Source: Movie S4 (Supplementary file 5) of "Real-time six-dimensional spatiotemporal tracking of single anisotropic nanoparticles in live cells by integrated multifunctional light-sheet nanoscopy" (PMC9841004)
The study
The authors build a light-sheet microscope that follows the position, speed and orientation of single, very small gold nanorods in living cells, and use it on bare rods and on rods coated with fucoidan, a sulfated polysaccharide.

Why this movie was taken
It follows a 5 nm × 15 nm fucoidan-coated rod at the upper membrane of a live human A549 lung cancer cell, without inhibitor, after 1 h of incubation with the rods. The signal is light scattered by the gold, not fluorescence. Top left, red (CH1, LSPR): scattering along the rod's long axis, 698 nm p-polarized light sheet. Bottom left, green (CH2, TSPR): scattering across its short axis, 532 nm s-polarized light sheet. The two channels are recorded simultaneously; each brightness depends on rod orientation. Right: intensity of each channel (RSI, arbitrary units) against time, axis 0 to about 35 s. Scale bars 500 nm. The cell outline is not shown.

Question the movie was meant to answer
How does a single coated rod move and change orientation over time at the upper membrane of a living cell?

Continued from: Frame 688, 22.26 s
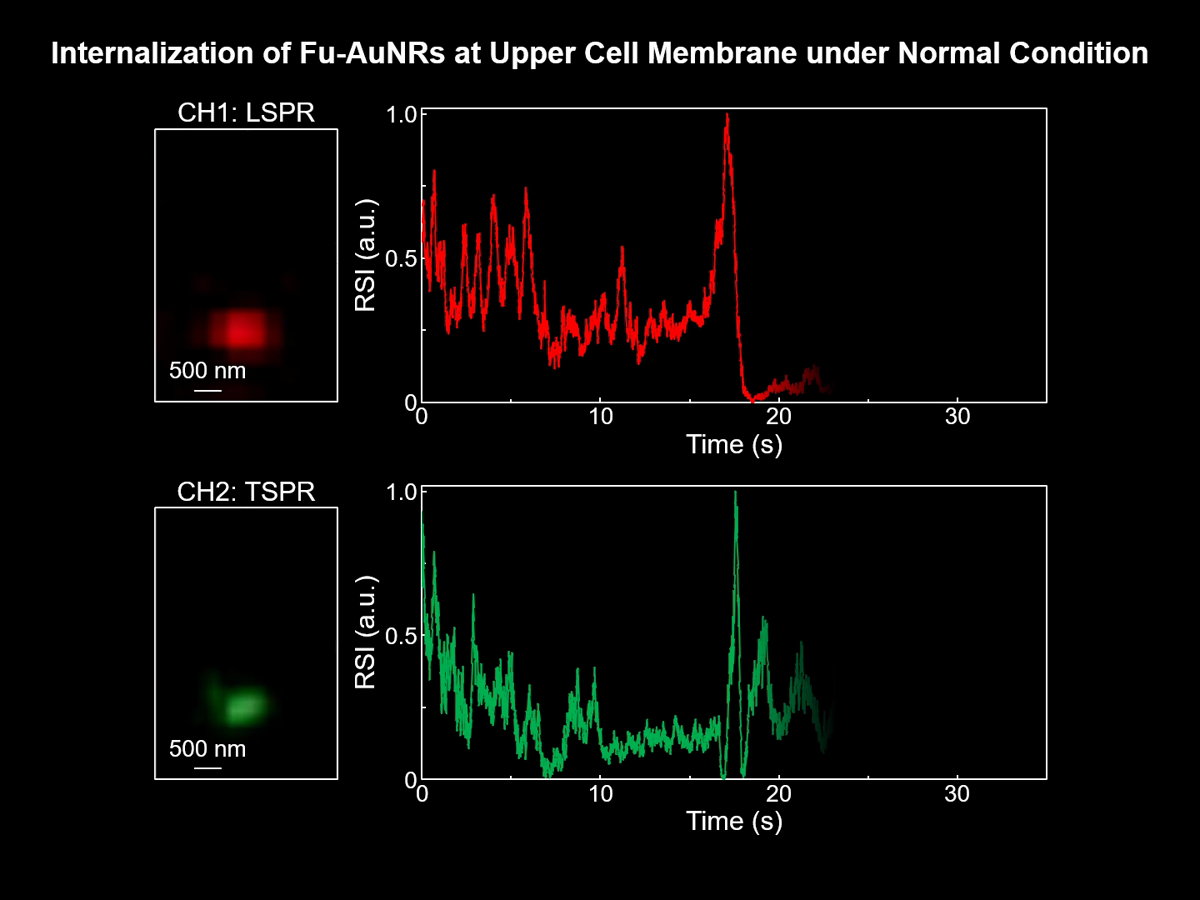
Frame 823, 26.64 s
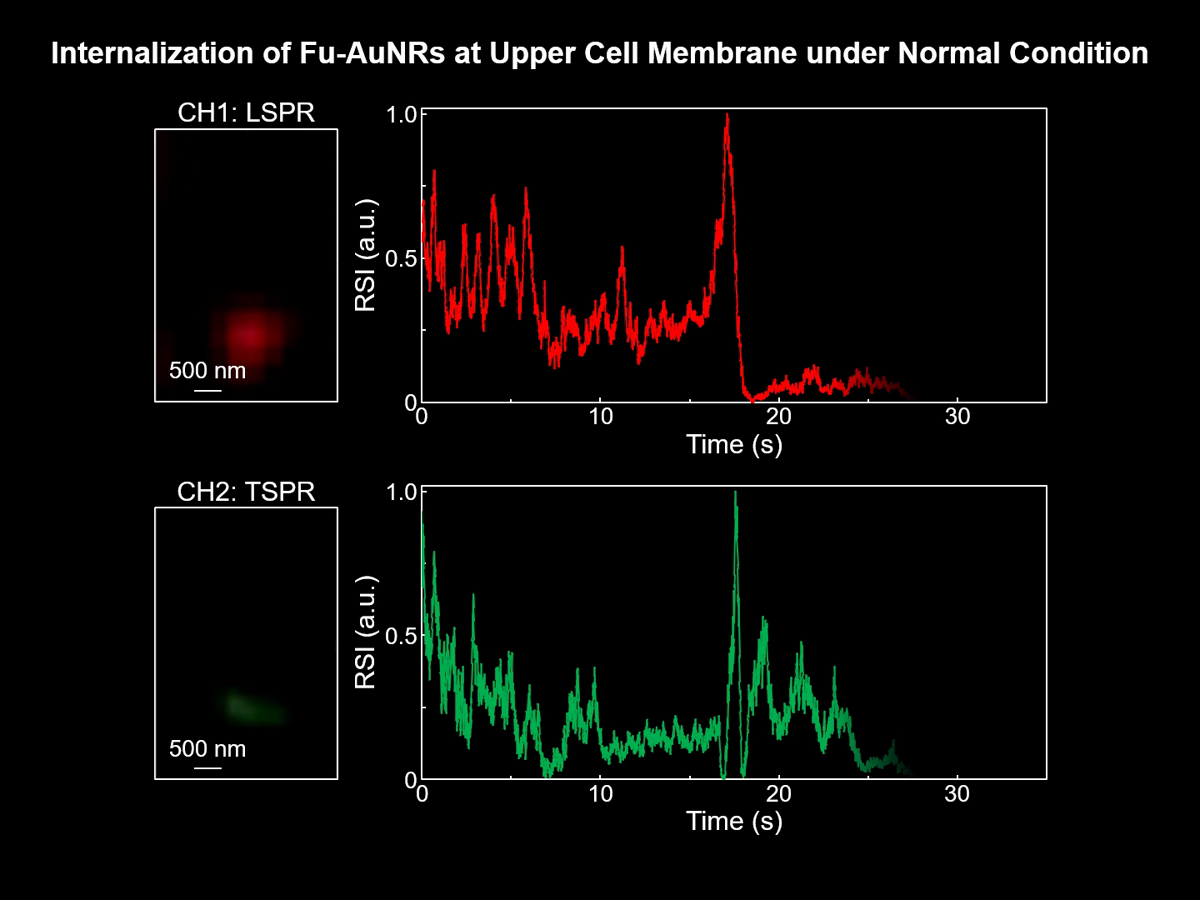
The rod stays held in its new patch while its reorientation appears to die down, as expected if more receptor bonds or a tightening membrane pocket were gripping it. TSPR hardly shifts, and LSPR drifts sideways by only about 0.2 µm. Successive TSPR peaks shrink from about 0.55 and 0.48 earlier to 0.39 near 23.1 s. TSPR then sinks to about 0.04 near 25 s, with only a small rebound near 26.4 s.

During that collapse LSPR holds at about 0.05-0.12, so a change in depth alone is a poor explanation; the rod probably settled into a tilt that scatters weakly in both channels. By the end LSPR dims as well, which could mean that the rod is also sinking out of the sheet, but its spot keeps much the same width, so loss of focus is not shown. Wrapping followed by inward movement would link these changes and fit early endocytosis. Still, no vesicle or membrane is visible, very fast tumbling would also flatten the traces, and the TSPR signal has recovered from such lows before.

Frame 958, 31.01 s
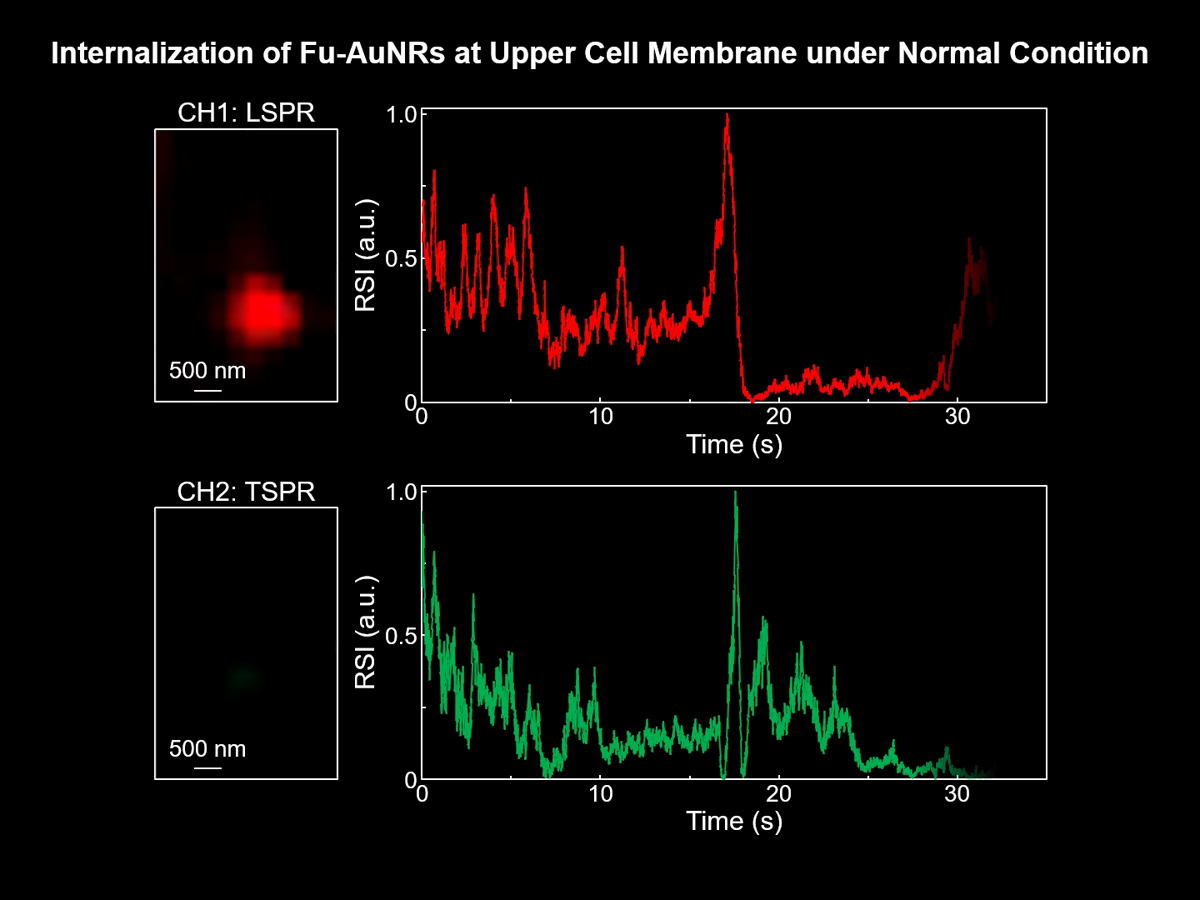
The rod has not been permanently gripped: it makes a sudden move to a new spot, partly back along its earlier glide, and its signals change again. After both bottom out near 27.5 s on the plotted clock, LSPR moves by about 0.4 µm and TSPR by 0.55-0.6 µm, almost all between 28.6 and 29.2 s. That is roughly 1 µm/s, as fast as the earlier glide. On the plotted clock, which lags the images by about half a second here, TSPR makes a small peak near 29.4 s in the middle of this move as LSPR briefly dips. Most of the LSPR rise follows, to about 0.57 near 30.7 s, while TSPR falls almost to zero. These opposite changes suggest that the long axis swung toward the p-polarized light mainly after the rod arrived.

The LSPR and TSPR spots end farther apart than before, by about 0.4 µm instead of 0.2 µm, so a new neighbour dominating one channel could mimic the turn. As near 17 s, fast movement and changing signals come together, so loss of some bonds or a shift in cortical actin may release the rod on both counts. A carrier vesicle moving and turning would look similar and could reverse direction, and cell or stage motion could supply the displacement. The LSPR return weakens the case for steady wrapping and sinking; the rod remains within the sheet, and uptake is unproven.

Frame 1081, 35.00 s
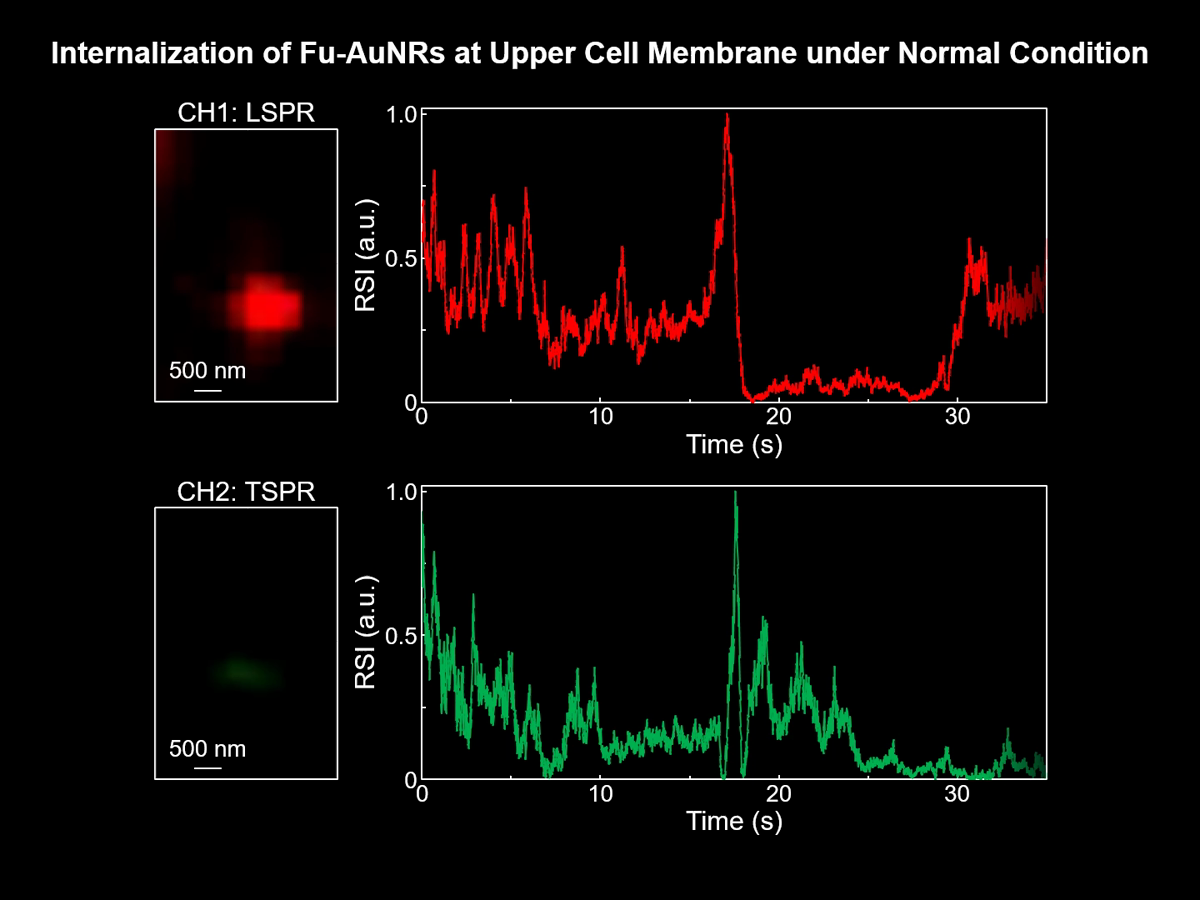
The rod settles at its new spot and wobbles around a fairly steady tilt, probably still tethered to the membrane or held in a shallow pocket. LSPR and TSPR creep by only about 0.1 µm. On the plotted clock, LSPR drops from about 0.5 to 0.3 near 32 s, then holds around 0.35 with rapid jitter of about 0.1, more than in the quiet phase at 12.5-15.5 s, and climbs above 0.5 again at the very end. TSPR rises briefly to about 0.17 near 33 s and sinks again. A small turn away from the p-polarized light and back could explain this exchange, leaving the rod in a restricted range of tilts.

At its brightest, TSPR splits into two lobes about 0.6 µm apart, with LSPR lying between them along that line but about 0.25 µm to one side. A second scatterer would do this, as could a tilted, defocused rod, so the angle stays uncertain.

Over 35 s, the movie shows stop-and-go movement with changing orientation. LSPR persists to the end, so internalization, though possible, is not demonstrated.

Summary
A fucoidan-coated rod at the A549 upper membrane probably binds surface receptors through its sulfate groups. Lipid flow, cortical actin and endocytic machinery could then carry, confine or wrap it, while loose bonds let it turn. The partner is unknown and the membrane is unseen. The rod stepped about 0.35 µm at 1-2 s and crept 0.3 µm further by 8 s, with strong, often unmatched LSPR and TSPR swings. It hopped sideways near 9.8 s, wandered back, and turned less from 12.5 to 15.5 s while sliding slowly. Between about 16.3 and 18 s it glided 1.5 µm; LSPR peaked near 17.1 s and TSPR near 17.6 s, suggesting a large turn, although a second TSPR scatterer merged with it then. It settled: LSPR stayed low until about 29 s while TSPR peaks shrank, as if grip were tightening. That state reversed. The rod moved partly back, about 0.4 µm, at 28.6-29.2 s, and LSPR then reached about 0.57 near 30.7 s before fluctuating around 0.35, with TSPR low, and rising at the end.

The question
The movie answers partly. The rod moves in a stop-and-go way, ending about 2 µm from its start, and reorients throughout, with the largest signal changes around the fast moves. The spots at 0.00, 8.26, 17.89, 26.64 and 35.00 s show the travel; the traces at 17.89 and 35.00 s show opposite LSPR and TSPR changes that best support turning. Exact angles cannot be read, because height, separately scaled intensities and a second scatterer (likely at 16.72, possible at 35.00 s) also matter. Without a cell outline, whole-cell or stage motion cannot be excluded. Internalization, named in the title, is not demonstrated: no vesicle is visible and LSPR persists.

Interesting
1. Fast travel and large signal changes coincide near 17 and 29 s. LSPR began to rise before the first move, but mostly after the second. Lost bonds or a shifting actin corral could release travel and turning together. Confidence is moderate for the coincidence, low for the cause. Latrunculin or free fucoidan as competitor, tracked in many rods beside fixed reference beads, would test it.

2. The rod glides at about 0.7-0.9 µm/s around 17 s, then partly reverses at a similar speed near 29 s. This is about ten times faster than the actin-coupled drift of a virus (0.08 µm/s, PMC2777510) and near the speed of an early-endosome kinesin in vitro (0.8 µm/s, PMC10662051); motor-carried vesicles also reverse. In the study's four upper-membrane recordings under the dynamin inhibitor dynasore, the LSPR spot stayed within about 0.7 µm along either axis for 40 s, so long moves might need dynamin-dependent steps. One movie is too little to say, and cell or stage motion remains possible. Confidence is low. Labelled microtubules and early endosomes, nocodazole and reference beads would discriminate.

3. From 18 to 27 s TSPR swings shrink while LSPR stays low, then LSPR recovers. This could be reversible wrapping, such as an abortive endocytic pit, or sinking and return. Transferrin-coated rods in clathrin pits also go quiet, for tens of seconds, before turning resumes (PMC5638882). Confidence is low. Imaging labelled clathrin or caveolin and a membrane dye together with the rod, with and without a dynamin inhibitor, would test it.

